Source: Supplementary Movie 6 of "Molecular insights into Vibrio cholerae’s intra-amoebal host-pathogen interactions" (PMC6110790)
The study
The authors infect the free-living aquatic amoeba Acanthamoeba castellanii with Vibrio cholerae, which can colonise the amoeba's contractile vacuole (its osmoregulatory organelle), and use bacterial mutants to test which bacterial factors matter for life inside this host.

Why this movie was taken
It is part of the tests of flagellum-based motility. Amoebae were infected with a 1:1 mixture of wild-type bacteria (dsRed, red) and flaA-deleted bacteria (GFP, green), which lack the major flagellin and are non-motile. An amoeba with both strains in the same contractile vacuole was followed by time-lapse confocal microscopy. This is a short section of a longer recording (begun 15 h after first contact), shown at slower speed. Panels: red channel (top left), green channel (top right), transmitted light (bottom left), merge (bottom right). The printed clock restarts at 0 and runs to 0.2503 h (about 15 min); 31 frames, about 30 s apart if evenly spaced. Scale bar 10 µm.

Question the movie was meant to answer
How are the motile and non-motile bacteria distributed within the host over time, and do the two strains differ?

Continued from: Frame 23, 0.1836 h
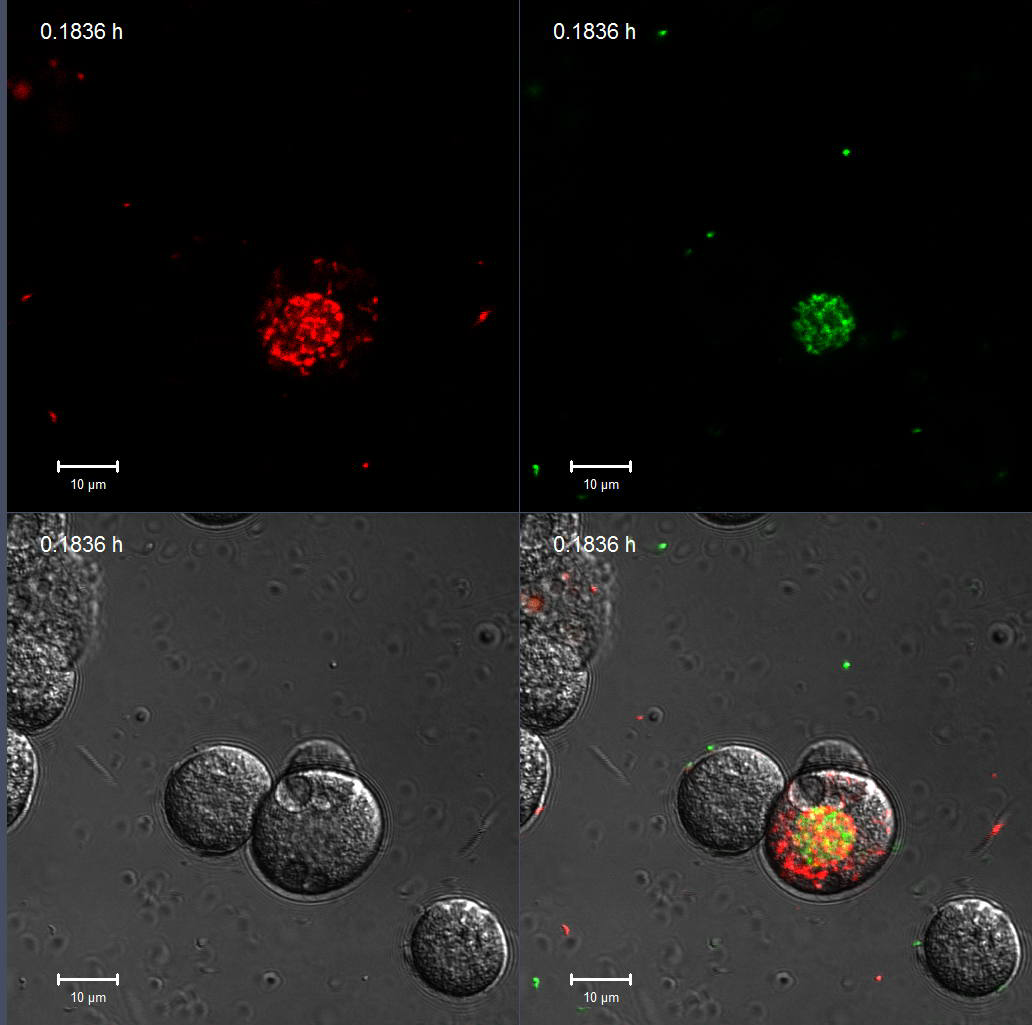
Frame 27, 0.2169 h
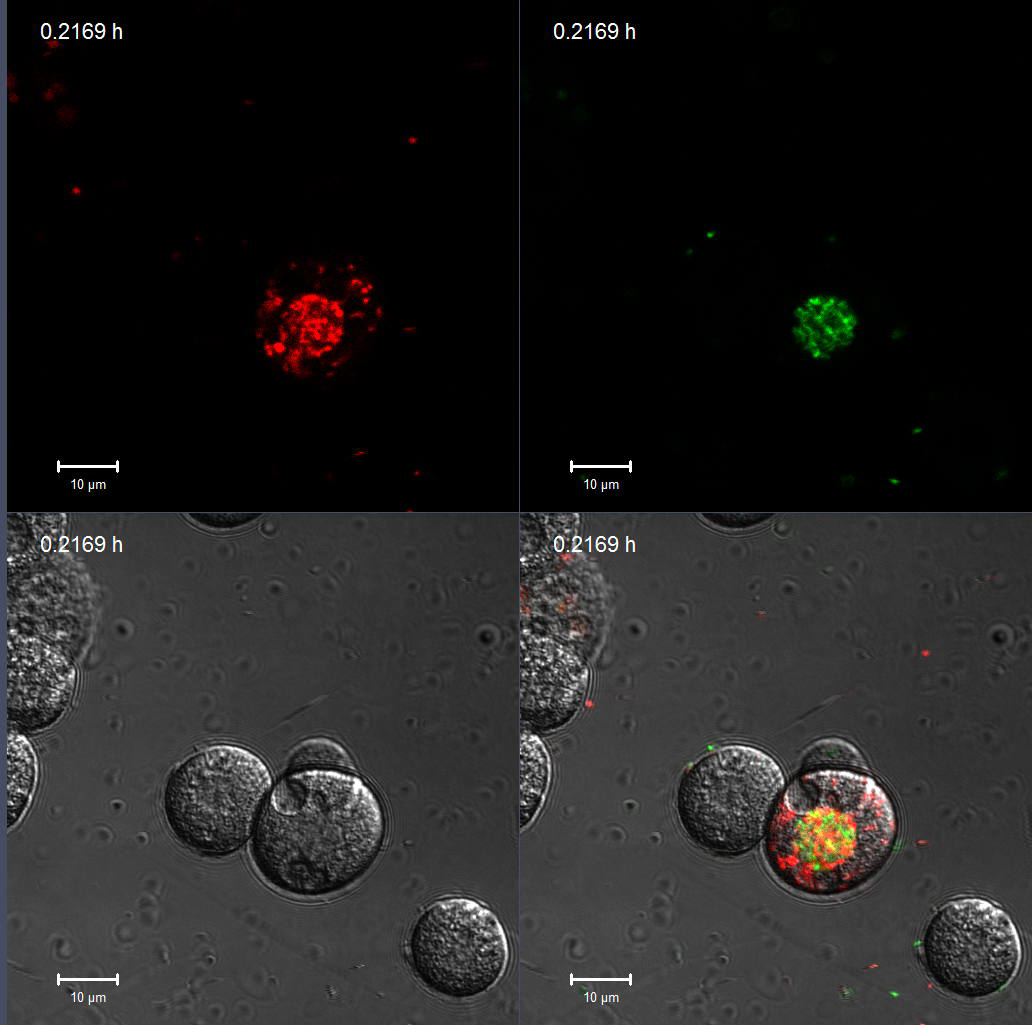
Wild-type Vibrio spread around the host cytoplasm again after crowding the breach side. At 0.1919 h dsRed cells still concentrate between the breach and the paired vacuoles and the opposite flank is sparse. By 0.2002 h that flank is being repopulated, by 0.2086 h more cells line the edge under the attached cell, and small groups gather on the opposite flank by 0.2169 h, while others remain on the breach side. The bacteria therefore have not settled in one pole, although swimming, cytoplasmic flow and focus cannot be separated at this frame interval.

A dsRed-poor gap now sets parts of the peripheral population apart from the wild-type cells still in the old colony, whose dsRed signal has barely changed since about 0.12 h. Early loss was therefore followed by a held remainder. The flaA colony rearranges its clumps slightly but keeps its position and width, with no clear new strays in the cytoplasm. Two wild-type populations thus coexist, one dispersed and one apparently still held with the mutants, so motility probably aids escape without guaranteeing it.

The host's outline and clear vacuole persist, with no visible lysis. Outside, one mutant stays fixed to the neighbouring rounded amoeba while others come and go, consistent with adhesion versus drift.

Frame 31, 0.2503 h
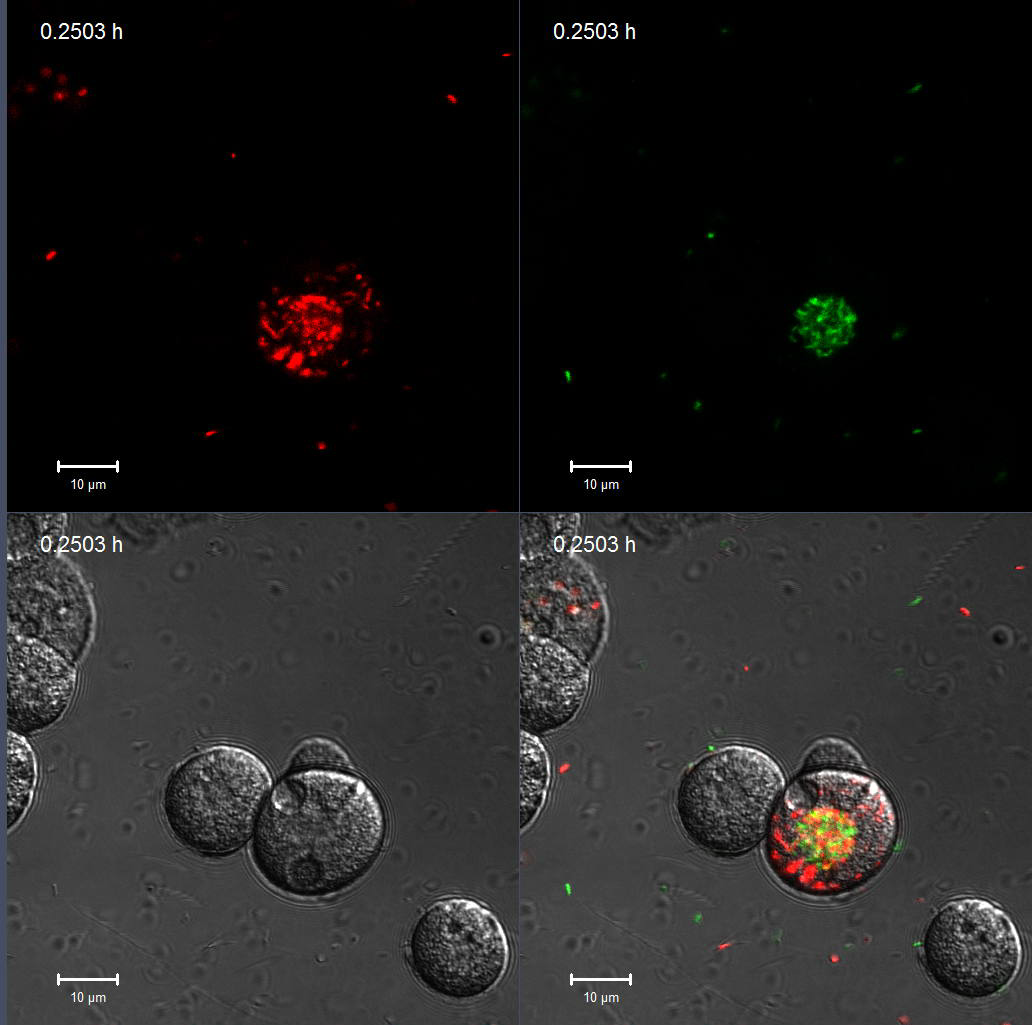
Some escaped wild-type Vibrio now gather into groups, while others remain scattered through the host cytoplasm. At 0.2253 h the crowd on the breach side condenses into a bright, irregular dsRed band beside the paired vacuoles, and by 0.2336 h this has resolved into several compact masses about 2-3.5 µm across, too large for single cells. They persist in changing shapes to 0.2503 h, when more cells also line the breach flank. At 0.2253 h the two neighbouring vacuoles are replaced by one larger round vacuole about 5 µm across, so they probably fused. Bacteria may be crowding into the narrow cytoplasm left around it, or the host may be enclosing them; no membrane marker separates these. Some escapees are therefore not dispersing individually.

The flaA colony stays at the old vacuole site with the same width. Its dsRed signal falls by another eighth, so wild-type cells may still be leaving, though many remain. A small GFP cluster loosens at the colony's breach-side edge but stays next to it. Outside, a serrated dsRed track matching one in transmitted light at 0.2420 h again supports wild-type swimming.

The host remains round, without visible lysis. Within this host, the strains end clearly segregated: wild type in both colony and cytoplasm, mutants almost entirely in the colony. This fits motility-aided dispersal, with flow and clumping probably contributing.

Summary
The contractile vacuole normally collects and expels excess water, but in this rounded amoeba it houses a mixed Vibrio cholerae colony. The vacuole holds both strains in a sharply bounded sphere about 10 µm across until 0.0501 h, when it widens by about 5% and both reporters dim. By 0.0584 h one side becomes ragged and dsRed wild-type cells emerge inside the host's outline, so the vacuole membrane probably breached into the cytoplasm, perhaps after swelling. By 0.0751-0.1001 h the wild type surrounds the colony and reaches the host's periphery, densest near the breach, then keeps redistributing until the end. The colony's dsRed signal falls by about a third by 0.12 h, holds, then declines a little more after 0.22 h. The GFP flaA mutant stays at the old vacuole site throughout, loosening and widening slightly; one stray is carried around the colony between 0.1001 and 0.1752 h. From 0.2253 h some escapees gather into masses while two nearby vacuoles become one. The host keeps its round outline and a clear vacuole, without visible lysis. Swimming probably aids escape and dispersal, while cytoplasmic flow may carry freed cells and clumping or residual membrane may hold the rest.

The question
The movie answers this clearly for distribution in this one host, but only partly for cause. At 0.0000 h both strains share the vacuole, the wild type nearly filling it and the mutant forming patches. From 0.0584 h the wild type leaves; at 0.1168, 0.1836 and 0.2503 h it occupies both cytoplasm and colony, whereas the mutant stays almost entirely in the colony. The study's other movies support this reading. In single-strain vacuoles the wild-type pattern scrambles between frames about 2 s apart, while flaA cells hold their places. In the full recording of this host the mutant colony remains in one piece and grows to about 14 µm, until wild-type cells flood the medium about 2.6 h after the rupture. The difference fits a requirement for flagellar motility in dispersal. However, flow, clumping and residual membrane could contribute, 30-second sampling cannot track swimming in the cytoplasm, and the reporters were not swapped here. More hosts, swapped reporters and a complemented mutant are needed.

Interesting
1. Many wild-type cells stay with the mutants after the breach (0.1168-0.2503 h). Residual membrane, matrix or loss of motility in some cells could hold them. The retention is fairly certain, its cause unknown. A vacuole-membrane marker, matrix mutants and fast imaging of single cells would test this.

2. A clear vacuole fills beside the colony, from roughly 4 to 6 µm (0.0334-0.0584 h), as the colonised vacuole swells and breaches, and stays nearly free of dsRed afterwards. It could be a replacement contractile vacuole, and damage may be selective for the colonised one. The filling and exclusion are fairly certain, its identity a guess. A contractile-vacuole marker and osmotic shifts, with high-speed imaging, could identify it and test whether swelling causes rupture.

3. Escaped wild-type cells form masses about 2-3.5 µm across (0.2253-0.2503 h) just as two adjacent vacuoles apparently fuse. The host may be re-enclosing them, or they may be crowded between compartments. The grouping is moderately certain, re-enclosure speculative. An Atg8 reporter, electron microscopy and longer imaging would separate these.

